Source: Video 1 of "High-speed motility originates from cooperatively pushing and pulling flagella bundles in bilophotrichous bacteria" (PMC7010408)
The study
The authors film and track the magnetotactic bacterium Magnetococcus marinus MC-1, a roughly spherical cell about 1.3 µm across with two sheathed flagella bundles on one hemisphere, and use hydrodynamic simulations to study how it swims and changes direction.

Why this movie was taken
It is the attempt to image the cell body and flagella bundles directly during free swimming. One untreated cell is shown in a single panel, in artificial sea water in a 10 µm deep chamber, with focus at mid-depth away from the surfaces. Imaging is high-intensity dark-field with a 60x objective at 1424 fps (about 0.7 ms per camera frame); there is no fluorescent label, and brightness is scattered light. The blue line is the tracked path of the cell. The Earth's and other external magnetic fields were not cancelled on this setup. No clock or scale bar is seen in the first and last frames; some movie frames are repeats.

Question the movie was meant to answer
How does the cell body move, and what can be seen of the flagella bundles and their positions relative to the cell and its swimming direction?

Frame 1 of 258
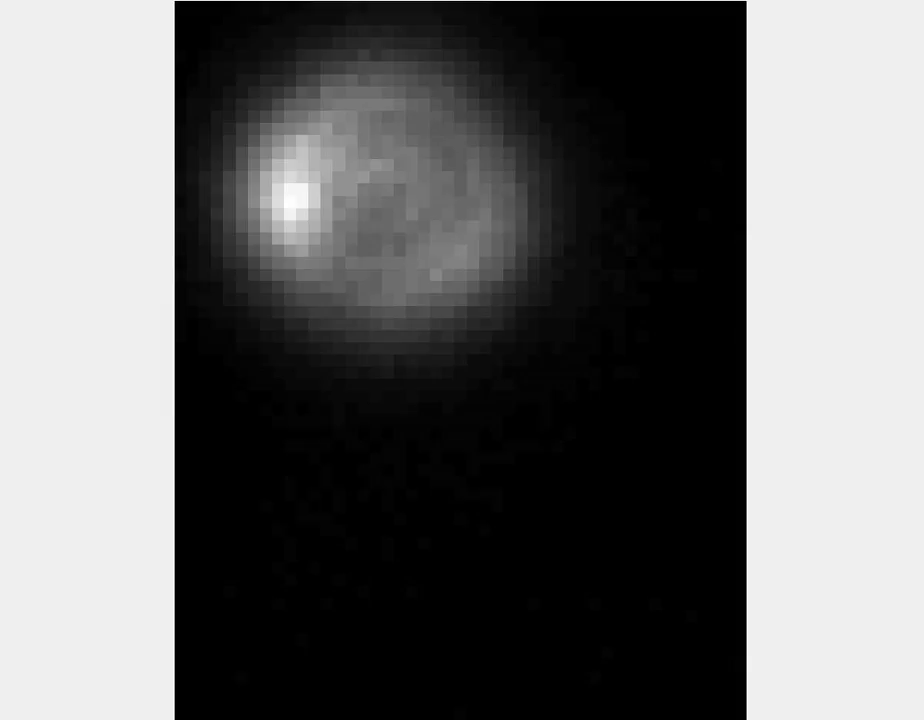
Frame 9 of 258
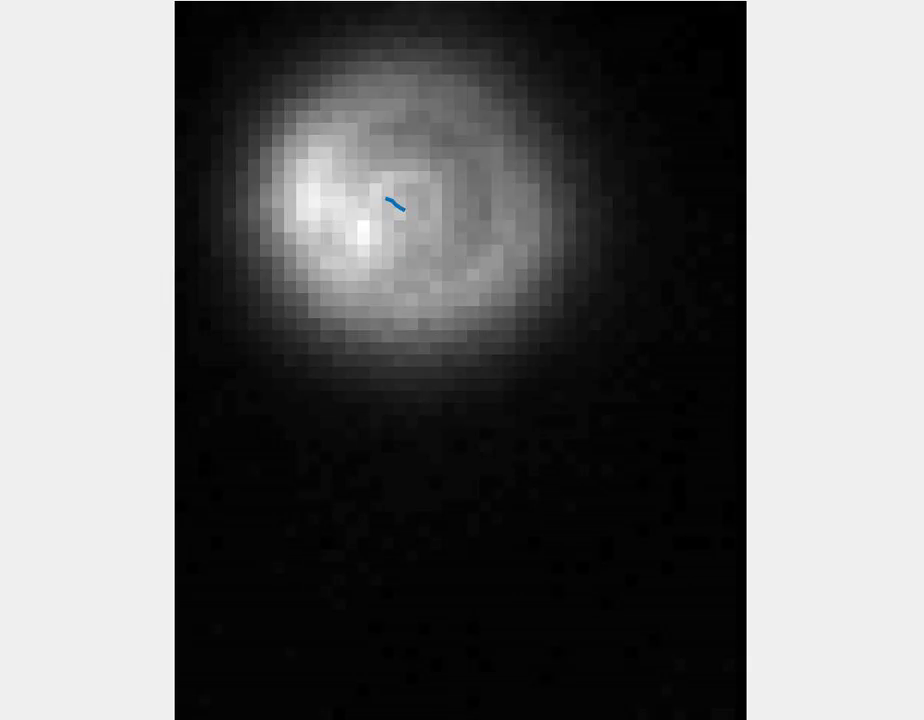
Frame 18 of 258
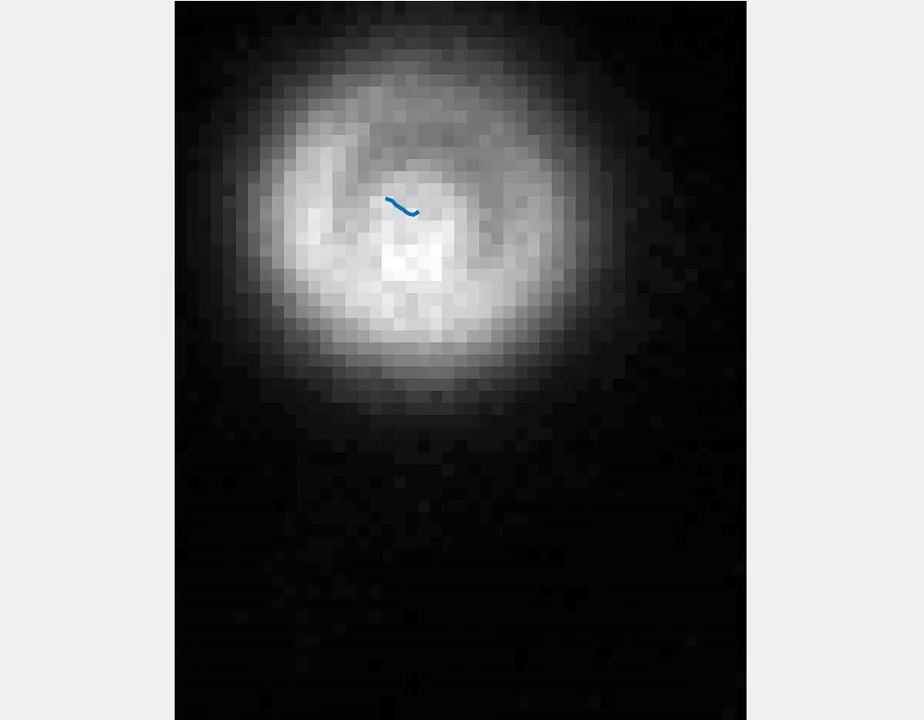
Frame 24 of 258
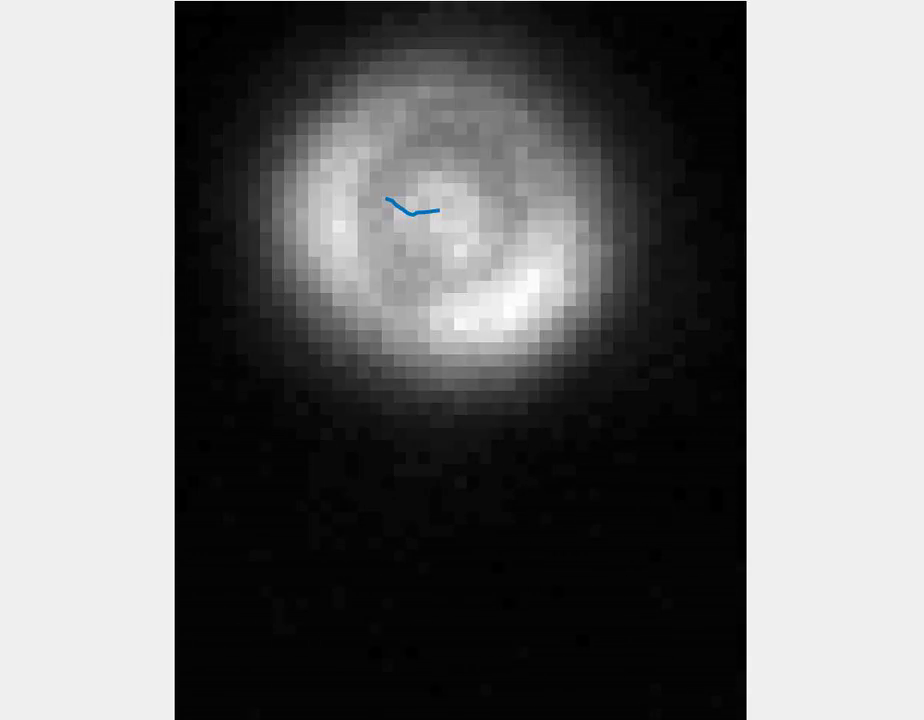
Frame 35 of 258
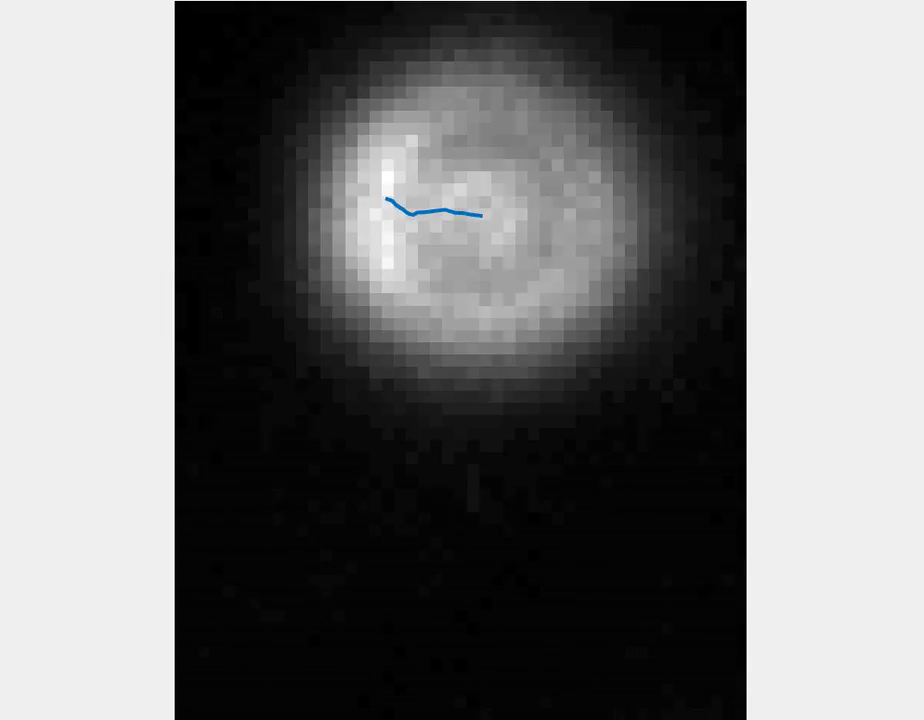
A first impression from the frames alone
Body spin and path winding run at different rates, which a rigid swimmer with fixed thrust cannot do. Seen: scatterers re-enter the face several times (about every 9-13 ms) within each 53-56 ms cycle of the path. Established physics: at low Reynolds number, a rigid body with constant force and torque in its own frame turns at one constant angular velocity and traces one simple helix, so body orientation and path share one period. Inference: two rates imply that something is not fixed in the body frame, for example bundles that change orientation relative to the body, two bundles with unequal or time-varying thrust and torque, or an outside torque from the uncancelled magnetic field acting on the magnetosomes. The path would then be a compound (nested) helix. The small kinks near frames 15-18 and 177-191 and the loop at 52-89 may be the fast component.

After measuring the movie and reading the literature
Swimming cell may spin three times per path turn
In one filmed cell (1 of 1, about 1.6 turns of its corkscrew path) the bright flagella spots repeat once per path turn, yet between repeats they move as if the cell spins about three times per turn; the authors report the shared period and the double helix, but not this faster spin.

The test this claim needs, two periods in an independent 3D track over many cycles, cannot be run. Everything here is one cell over about 1.6 path turns.

The first reader saw spots re-enter the cell's face every 9-13 ms while the path curved with a 53-56 ms period, and inferred that body spin and path run at different rates. The path period is real, 53-54 ms. The entries are real but clustered: 3 of 4 gaps are 10-13 ms and one is 41 ms. The spot pattern as a whole returns with the path: the brightness pattern correlates 0.65 with itself after 53.4 ms and 0.11 after 11.2 ms, and marked spots coincide best after 54.1 ms. Spots and path therefore share a period, as the authors state. Unrelated rates are unlikely.

Sharing a period does not mean sharing a rate. A steady turn about one axis at 53.4 ms misses the marked spots by 0.43 cell radii. A spin carried on a 53.4 ms precession misses by 0.16 when the spin is three times faster, and by 0.26-0.41 at ratios 1, 2, 4 and 5. None of 52 scrambled tracks with the same repeat and local speed fits as well. Fitted to the first turn alone, the 3:1 model predicts the remainder at 0.23 radii, against 0.33-0.43 for the other ratios, though simply copying the previous turn does as well (0.22). The fitted precession axis lies mainly along the path's drift direction.

Several results go against a true 3:1 body spin. The model was chosen after seeing the data. It fails if all marks are one spot (0.35). It places the spots 157 degrees apart, odd for bundles on one hemisphere. With the ratio left free, early data predict later data poorly (0.35-0.43). The path itself shows no 17.7 ms component; its small wiggle is nearer 10.75 ms and misses a noise test (p = 0.08). The marks are on bundles, so swinging bundle bases remain possible.

The cause is untested here. Magnetic torque is a weak rival: helices occur with the field cancelled and simulated paths barely change at 50 uT. Pusher-puller drive is the authors' inference from simulation; there, body marker and large path share 74.5 time units.

The paper already has the double helix, the two-bundle crossings (Figure 4) and the shared period. An inclined-moment simulation gives a similar nested path. What may be left as new is the threefold spin within each turn, as a lead from one cell.

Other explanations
(1) Body turns once per large helix, as the marker does in the pusher-puller simulation, and the crossings are just two bundles passing. For: shared period; the authors' account. Against: uniform rotation at that rate misses by 0.43 R, though the simulated marker itself misses by 0.27-0.33 R. About 30%.
(2) Bundle parts swing relative to the body, locked to the path. For: the spots are bundle sections, some beyond the rim; 157 degree separation is odd for body-fixed points. Against: a body-fixed two-rate model already fits at 0.16 R. About 30%, can add to others.
(3) Spin and path unrelated in rate. For: short gaps between entries. Against: repeat at 53-54 ms. About 3%.
(4) Magnetic torque from the uncancelled field (about 206 uT from stated components). For: an inclined moment gives double helices in a strong-field simulation. Against: helices persist with the field cancelled, and simulated paths at 50 uT look like 0 T; 206 uT itself was not simulated. About 5% as main cause.
(5) Defocus, fixed bright left rim or marking error. For: the rim is bright almost throughout, and marking is semi-automatic. Against: the repeat survives removal of static and defocus terms. Under 5% for the spots, but it could degrade the rate fits.

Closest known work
Nearest: PMC7010408, the source (opened). Same cell, same spots, same shared period, double helix and candidate causes; left over is only the possible 3:1 spin inside each path turn. PMC7987682 (opened, passages): simulated one-flagellum magnetotactic swimmer with a small wiggle on a large helix from precession of an inclined moment; a known kind of two-rate motion, but with another cause and no spot data. PMC6356978 (opened, passages): two steadily rotating flagella, symmetric model, straight bulk path with small oscillations. PMC7175107 (opened, passages): review; strain MO-1 swims on helical paths; no spin-to-path ratio in the passages read.

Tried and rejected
Raw dipole angle as spin angle: spoiled by the bright left rim. Path spectra: no sharp peak; 11 ms bump below a random-walk null; p = 0.08 after removing harmonics. Injected small helices of 0.6-1.15 px at 14.4 ms are recovered near their size, 0.3 px only roughly. Spot pull on the centre as cause of the wiggle: in-focus mask and edge-fit centres agree (r = 0.996, 0.963), dipole correlation about 0.2. Edge-fit centres far out of focus: unreliable. Per-stretch rotation fits: the 38 ms stretch joins two of the paper's intervals, so its rate is not used. First surrogate run (0 of 112 at or below 0.16): not relied on, since surrogates got fewer starts and the unlocked search often stops early; redone with equal search, 0 of 52. My first report's wording that spots and path simply share one rate: too strong, because a locked 3:1 motion also shares the period.

